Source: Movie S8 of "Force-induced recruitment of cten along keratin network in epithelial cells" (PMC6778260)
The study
The authors pull on colonies of cultured epithelial cells with a micrometre-sized glass needle and film how tensin proteins and the cytoskeleton behave under stretch. The needle is placed on a neighbouring sacrificial cell and moved away, so strain reaches the filmed cells through cell-cell contacts.

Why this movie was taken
It tests keratin-deficient cells. These are MDCK (dog kidney) cells with a CRISPR partial knockout of keratin 8, the natural partner of keratin 18 (keratin 8 level 47% of wild type). Left: K18, keratin 18 (probably mEmerald-tagged). Middle: cten, i.e. tensin 4 (probably tomato-tagged). Right: merge, K18 green and cten red. Spinning disk confocal, 40x objective. The clock (minutes:seconds) runs from 00:00 to 02:55, about 5 s per frame. The scale bar length is not stated for the movie (probably 10 µm, as in the matching figure).

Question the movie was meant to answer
How are keratin 18 and cten distributed in keratin 8-deficient cells before and during stretch, and does either distribution change?

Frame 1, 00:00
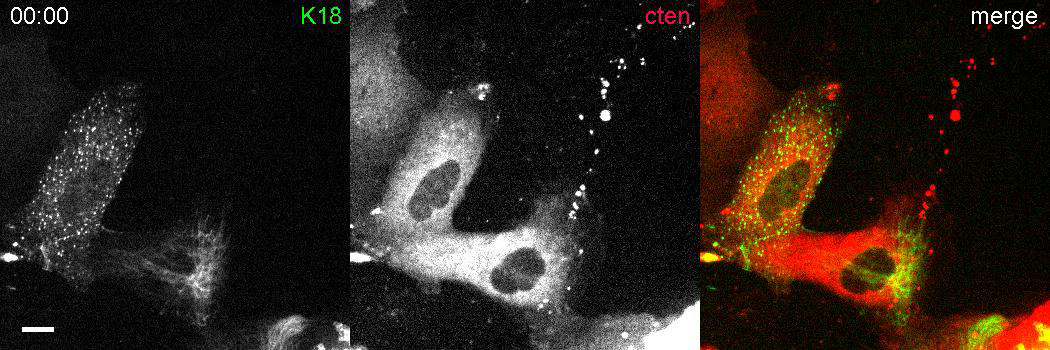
Keratin filaments are built from obligate pairs of a type I and a type II keratin, here K18 with K8. They normally form a cable network that spans the cell, anchors at desmosomes and carries tension between neighbours. Cten, a tensin without the actin-binding region of its relatives, is known to bind integrin tails at focal adhesions. The experiment asks whether strain arriving through cell-cell contacts redistributes cten or K18 when K8 is scarce.

The two central cells start from different keratin states. In the elongated upper cell, K18 sits in scattered puncta with no resolvable network, as expected if it lacks partner and collects as unassembled aggregates; the only line of K18 follows its contact with the cell below, where desmosomes would anchor keratin. Its lower neighbour still builds filaments, bundled beside and across the nucleus and fanning toward its free end. This cell probably retains K8, consistent with a partial knockout, though differing expression of tagged K18 could contribute.

Cten is mostly diffuse in the cytoplasm of both cells and largely excluded from nuclei, with a few bright spots at the upper cell's tip, possibly adhesions. It traces no fibres, even where the lower cell has filaments. Both nuclei are already notched before any visible pull. The cten-positive dots outside these cells may be shed membrane or belong to a neighbour too dim to see. One frame cannot show whether strain has begun.

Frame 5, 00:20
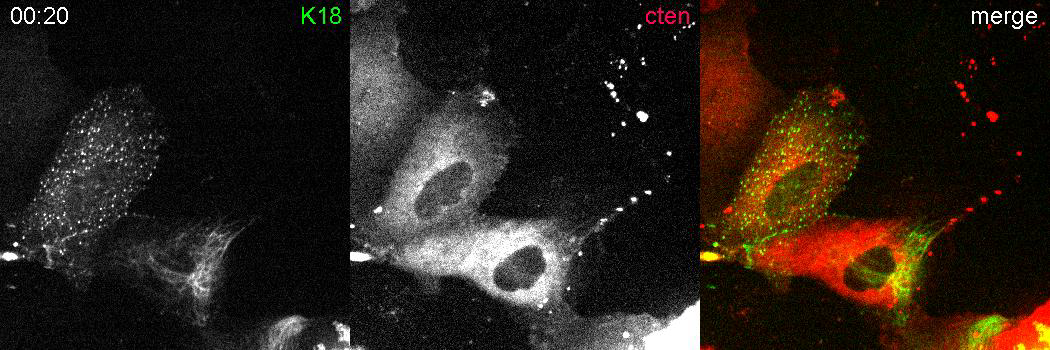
Strain has now reached both cells, and they deform within seconds. Almost nothing moves at first; the upper cell begins to shift by 00:10, the pull is clear by 00:15 and strong at 00:20. The upper cell's flank is drawn outward into a broad, ragged bulge and its nucleus tilts toward the pull, so far with little lengthening. The lower cell's free corner is pulled to a point, where its K18 filaments gather and line up with the force, as a load-bearing network should, while its nucleus has scarcely moved.

The cten-positive dots travel outward and straighten into a line ending near that corner, so they probably ride on a dim or unlabelled cell that transmits the pull. Such a cell probably fills the dark space and tugs the upper cell's flank too.

In the upper cell, K18 puncta are carried with the cytoplasm without joining into filaments. Cten stays diffuse in both cells, with no clear fibres appearing. Its dimming in the upper cell probably reflects thinning or a focus change rather than relocation, because an unstretched neighbour has dimmed very little.

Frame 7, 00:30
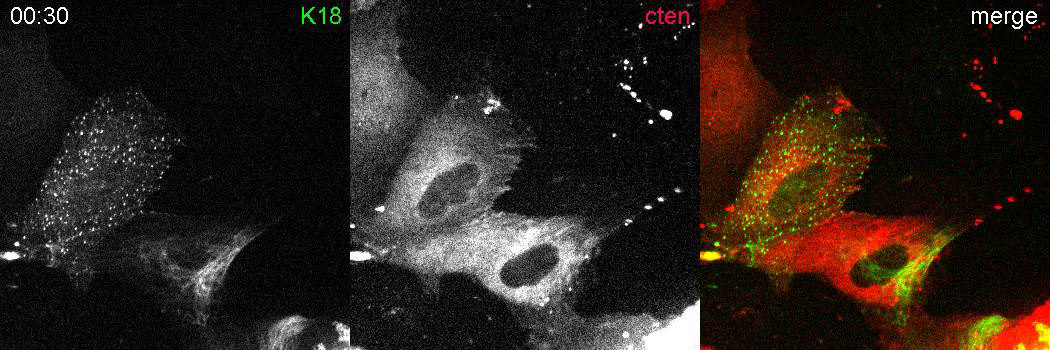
The pull slows but does not stop: both cells are drawn out strongly until 00:25, then advance less by 00:30, so strain is still rising. The lower cell's nucleus has lengthened and turned toward the pull, while its K18 filaments have closed into a tighter, straighter bundle running into the drawn-out corner. This fits filaments being aligned passively, as growth is unlikely to be this fast.

Cten is no longer purely diffuse. Faint streaks, roughly along the pull, emerge at the upper cell's spiky flank by 00:25 and sharpen by 00:30; weaker ones appear near its contact with the lower cell and in the lower cell near its stretched corner. In the lower cell they could follow keratin, though the overlap is unclear. In the upper cell K18 remains punctate, so cten there may mark actin or keratin too sparse to resolve. Cytoplasm drawn into membrane folds is an alternative to true recruitment, and most cten stays cytoplasmic.

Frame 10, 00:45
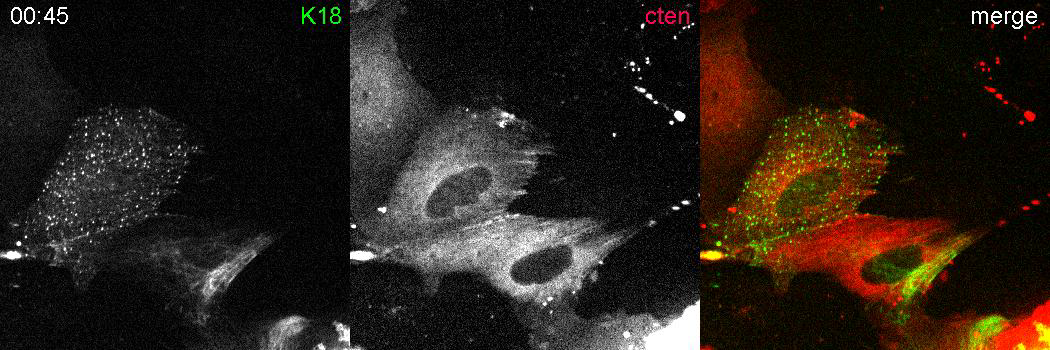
The pull picks up again: both cells are drawn out further through 00:40 and still measurably by 00:45. The upper cell's flank and nucleus shift toward the pull, and the dots beyond move the same way.

As strain rises, cten becomes more fibrous. Streaks sharpen in the upper cell's spikes, and by 00:40 the lower cell shows several straight lines converging on its stretched corner. A short bright patch also appears where the contact between the two cells meets their free edges, with a line running back from it by 00:45, so the loaded junction responds at about the same time as the spikes. Lines that sharpen along the strain axis make cten association with tensed fibres more likely, though cytoplasm squeezed into folds or overlapping membranes is not excluded, and most cten stays diffuse.

Which fibres remains open. In the lower cell cten overlaps the tightened K18 bundle near the corner, but its lines above the nucleus lie where K18 is faint, so they may follow sparse keratin or actin. The upper cell's K18 remains punctate, with some puncta lined up along one spike, possibly simply confined there.

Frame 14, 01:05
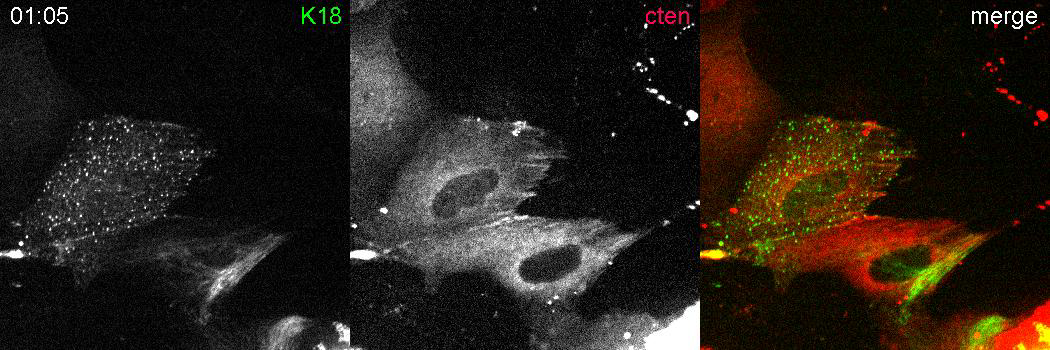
The pull continues, now as a slow, steady drag. The upper cell's spiky flank and the lower cell's corner advance a little in every frame, and the dots beyond move with them, so the needle is probably still moving and this is not the cells creeping under a fixed hold. The upper cell's far end stays put while its upper edge draws in, so it lengthens and narrows, as a cell anchored behind and pulled in front should.

Cten streaks in the upper cell travel forward with the spikes at much the same length. Along the contact, cten becomes thin, nearly parallel lines running back from the bright patch, and their contrast against the cytoplasm stops rising by about 00:55, although the cells are still being stretched. Junctional recruitment under load or overlapping membranes could produce this. Bulk cten remains cytoplasmic.

K18 does not reorganise: the upper cell's puncta simply travel with it, and the lower cell's bundle is drawn out. The scaffold for the upper cell's cten lines is unresolved. Cten lacks an actin-binding domain and is reported to gather along tension-bearing keratin when epithelial cells are stretched (PMC12383349), so keratin too sparse to see is at least as plausible as actin.

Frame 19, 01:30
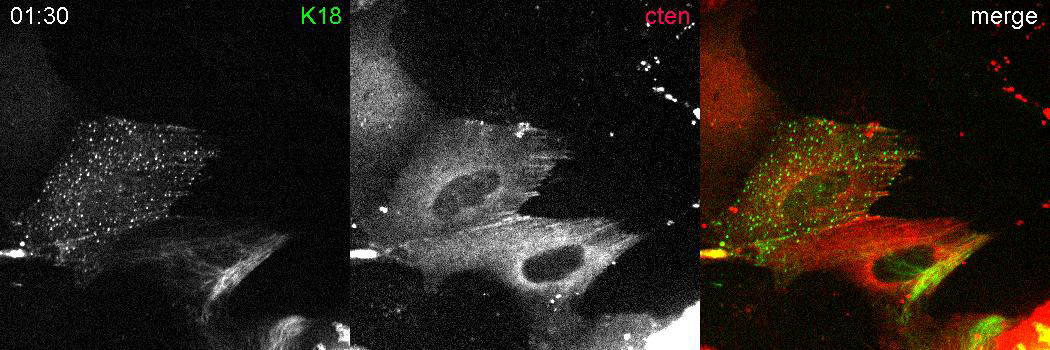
The stretch has nearly levelled off: the upper cell's flank and the lower cell's nucleus advance slightly until about 01:15 to 01:20 and then almost stop, so both cells are now close to constant strain.

Cten holds on the contact between them without clear further accumulation. The thin, nearly parallel lines running back from the free edge keep the contrast they had reached by 00:55, and stand out partly because the surrounding cytoplasm no longer moves. Lines of that length favour fibres or a junctional belt over a small patch of overlapping membrane. The border is probably carrying load, but no marker shows whether actin or junctional keratin underlies the lines. The spike streaks persist, as expected if tension is sustained.

K18 shows no rescue by strain: the upper cell's puncta stay separate, now including more along the spikes' axis. Fine filaments in the lower cell look crisper toward the contact, probably partly a focus change. Some could underlie cten there, but the brightest K18 bundle does not coincide with the brightest cten lines.

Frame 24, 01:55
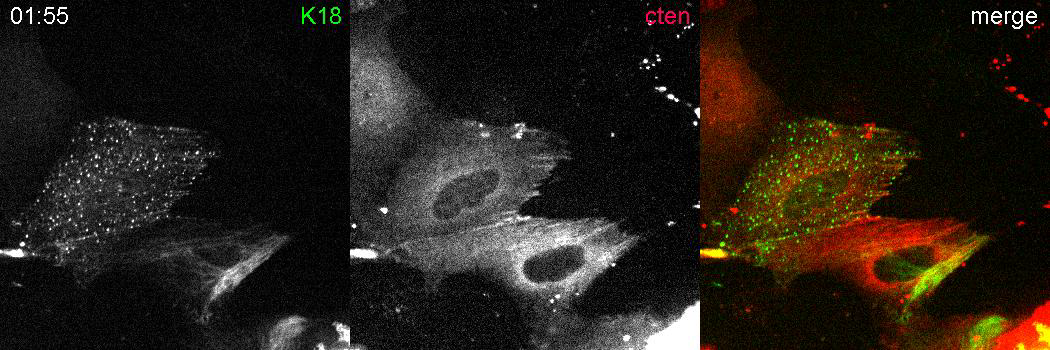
Both cells are now held at nearly constant strain: their nuclei, the upper cell's spikes and the lower cell's stretched corner stay in place throughout. This is a cleaner test than the drag before it, because cten's pattern can now be judged without motion.

The cten lines along the contact and in the spikes persist for these 25 s, neither dissolving nor clearly spreading. The contact lines look sharpest around 01:45 to 01:50, but that is within frame-to-frame noise, so cten accumulation there has probably reached a plateau. Persistence fits cten being retained on fibres still under load, although held membrane folds would persist too. Only release of the strain would show whether retention needs tension. Most cten remains cytoplasmic.

K18 is equally static, punctate in the upper cell and filamentous in the lower. Held strain therefore produces no visible network assembly on this timescale, as expected if missing K8 is what limits it. With motion gone, short faint K18 streaks can be made out in the upper cell's spikes, among aligned puncta. They may be sparse filaments or K18 confined in narrow folds, so the cten there does not clearly lack keratin.

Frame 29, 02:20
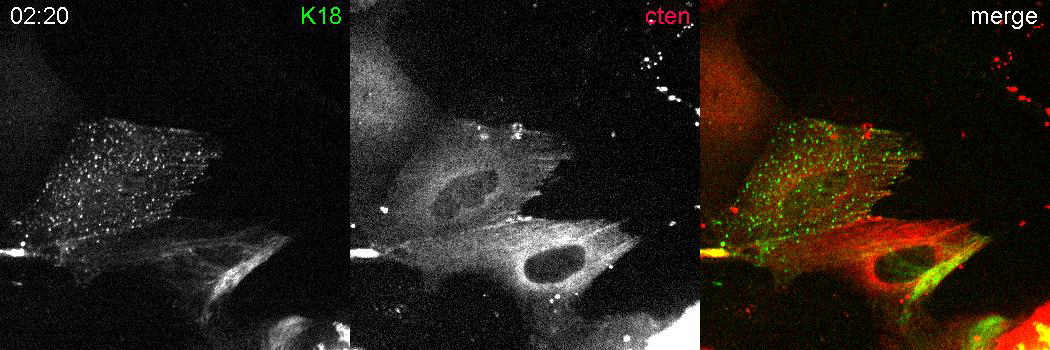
The cells remain under held strain: the upper cell's spikes, the lower cell's corner and both nuclear positions barely move. Cten stays on the contact with no new stretch to drive it: the bright patch at the free edge and the thin line running back from it persist to 02:20. The spike streaks also persist but are beginning to weaken against the cytoplasm.

The lower cell changes gradually. Cten brightens around its nucleus although bleaching dims an unstretched neighbour, and the nucleus starts to widen without shortening. Cytoplasm and nucleus may be relaxing under the held load, but a slow shift of focus to a thicker level of the cell would look the same. In the upper cell, the nuclear notch facing the contact looks deeper at 02:20. It was already there before the pull, so tension did not create it, and the contrast between nucleus and cytoplasm is now too low to show that it deepened.

K18 remains punctate above and filamentous below, so sustained strain still produces no visible network repair. In the lower cell, fine K18 filaments beside and above the nucleus run with the weak cten lines toward the corner, so keratin is a plausible scaffold there, although its thickest bundle carries no matching cten line.

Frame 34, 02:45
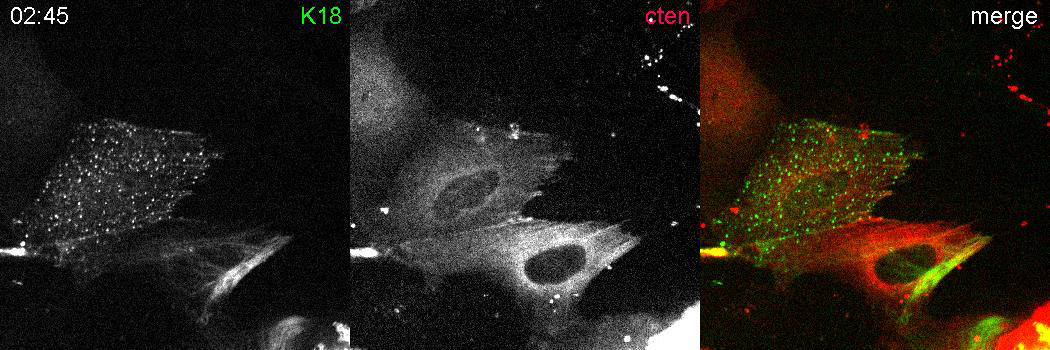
The cells stay under held strain, with the spikes, the stretched corner and both nuclear positions essentially in place, and cten remains along the contact without further stretch to drive it.

The cten streaks in the upper cell's spikes fade further against the local cytoplasm, so they are not on a true plateau, whereas the contact line keeps about the same contrast and does not clearly extend. Cten could be leaving the spikes as tension there relaxes, but a slow focus shift is equally possible. Bleaching alone is a poor explanation because it should dim streak and cytoplasm together.

The lower cell's nucleus continues to widen without shortening, and cten remains bright around it. This may be slow shape recovery under a held load or a fuller optical section; it is not a return to the rounder starting shape. The upper cell's nucleus is now so faintly outlined that the state of its notch cannot be judged.

K18 still shows no network repair: it stays punctate above and bundled below.

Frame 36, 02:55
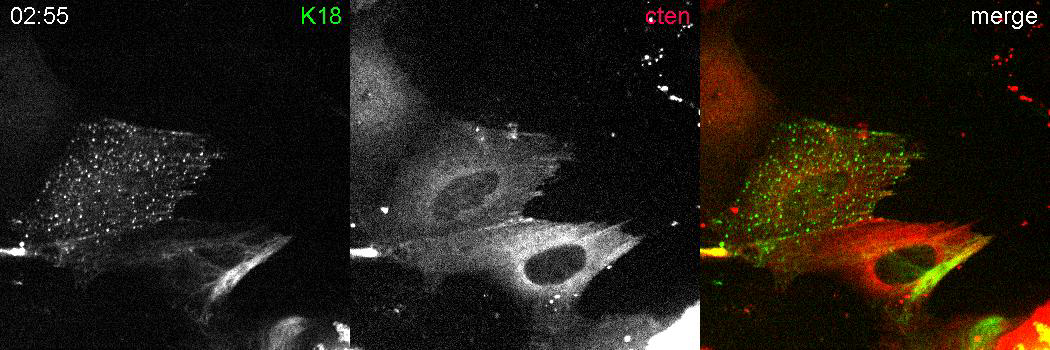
The cells end the movie still held under strain, with the spikes, the stretched corner and both nuclear positions essentially unchanged. Cten still runs along the contact as thin, nearly parallel strands within its earlier variation, while the spike streaks remain visible but weaker than when the hold began. The lower cell's nucleus ends wider than at the height of the pull, though still elongated and turned toward it.

Over the whole recording, strain drew a small share of cten onto lines in both cells within tens of seconds, while most stayed cytoplasmic. K18 was aligned where filaments already existed, and the upper cell's puncta never assembled into a network. Cten enrichment therefore appears even where K18 is mostly punctate, but it need not be independent of keratin: faint K18 streaks share the upper cell's spikes, and fine K18 filaments accompany the lower cell's weak cten lines. This fits reports that cten gathers along tension-bearing keratin in stretched epithelial cells (PMC12383349), with actin and membrane folds not excluded. Whether low K8 limits the response needs wild-type cells under matched strain. The strain is never visibly released, so its reversibility is untested.

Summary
Keratin 18 needs a type II partner, chiefly K8, to form load-bearing filaments, and these partial-knockout cells differ in how well they manage it. At 00:00 the upper cell holds K18 mainly as puncta, while its lower neighbour has a filament bundle. Cten is mostly cytoplasmic in both. Strain is clear by 00:15, probably through a dim neighbour, and draws the upper cell's flank into spikes and the lower cell's corner to a point. Both nuclei turn toward the pull, and the lower one lengthens markedly. The lower cell's K18 filaments tighten along the force, while the upper cell's puncta are simply carried along. Cten streaks appear from 00:25 and sharpen; lines along the contact level off by about 00:55, before the slow drag ends at about 01:20. From 01:30 to 02:55 strain is nearly constant: the contact lines persist, the spike streaks slowly weaken, and the lower nucleus widens, although focus drift could contribute. A small share of cten therefore associates with strain-aligned structures, possibly sparse keratin or actin, and cytoplasm in membrane folds is not excluded.

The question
The movie answers this partly. Before stretch (00:00), K18 is punctate in one cell and filamentous in the other, and cten is diffuse and traces no fibres. During stretch (00:30, 01:30), K18 filaments align where they exist, but puncta do not assemble into a network, even by 02:55. Cten stays largely cytoplasmic, with modest streaks in both cells and along their contact. K18 thus changes by passive deformation and cten by limited apparent enrichment. In the study's companion movie of a cell with a dense K18 network, cten forms bright lines along keratin by about 01:10, so the response here looks weaker. The comparison cannot show that K8 loss is the cause, because strain and expression are not matched and this movie has no actin marker, K8 level per cell or strain release.

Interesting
The punctate upper cell yields as a broad, multi-spiked flank, whereas the filamentous lower cell tapers to one corner. A keratin network may gather load into fewer paths. Confidence is low, because attachment geometry differs. Stretching K8-rescued and K8-null cells on identical micropatterns would test it.

Both nuclei turn toward the pull, including the one in the cell without a resolvable K18 network, which lengthens only slightly while the lower one changes shape strongly. Force can probably reach the nucleus through actin or cell-shape change. I am confident of the rotation but not of the route. Disrupting LINC complexes or actin before stretch would separate these.

Cten forms thin lines along the contact and in the spikes, whereas it is best known at integrin adhesions. Keratin is a credible scaffold: cten lacks an actin-binding domain and is reported on tension-bearing keratin (PMC12383349), faint K18 streaks share the spikes, and in a companion movie with an F-actin marker the cten lines do not simply follow the brightest actin. Confidence is moderate for enrichment and low for identity, given overlapping membranes and shifting focus. Z-stacks with E-cadherin, actin and membrane markers in complete K8 knockouts, followed by needle release, would test location and tension dependence.

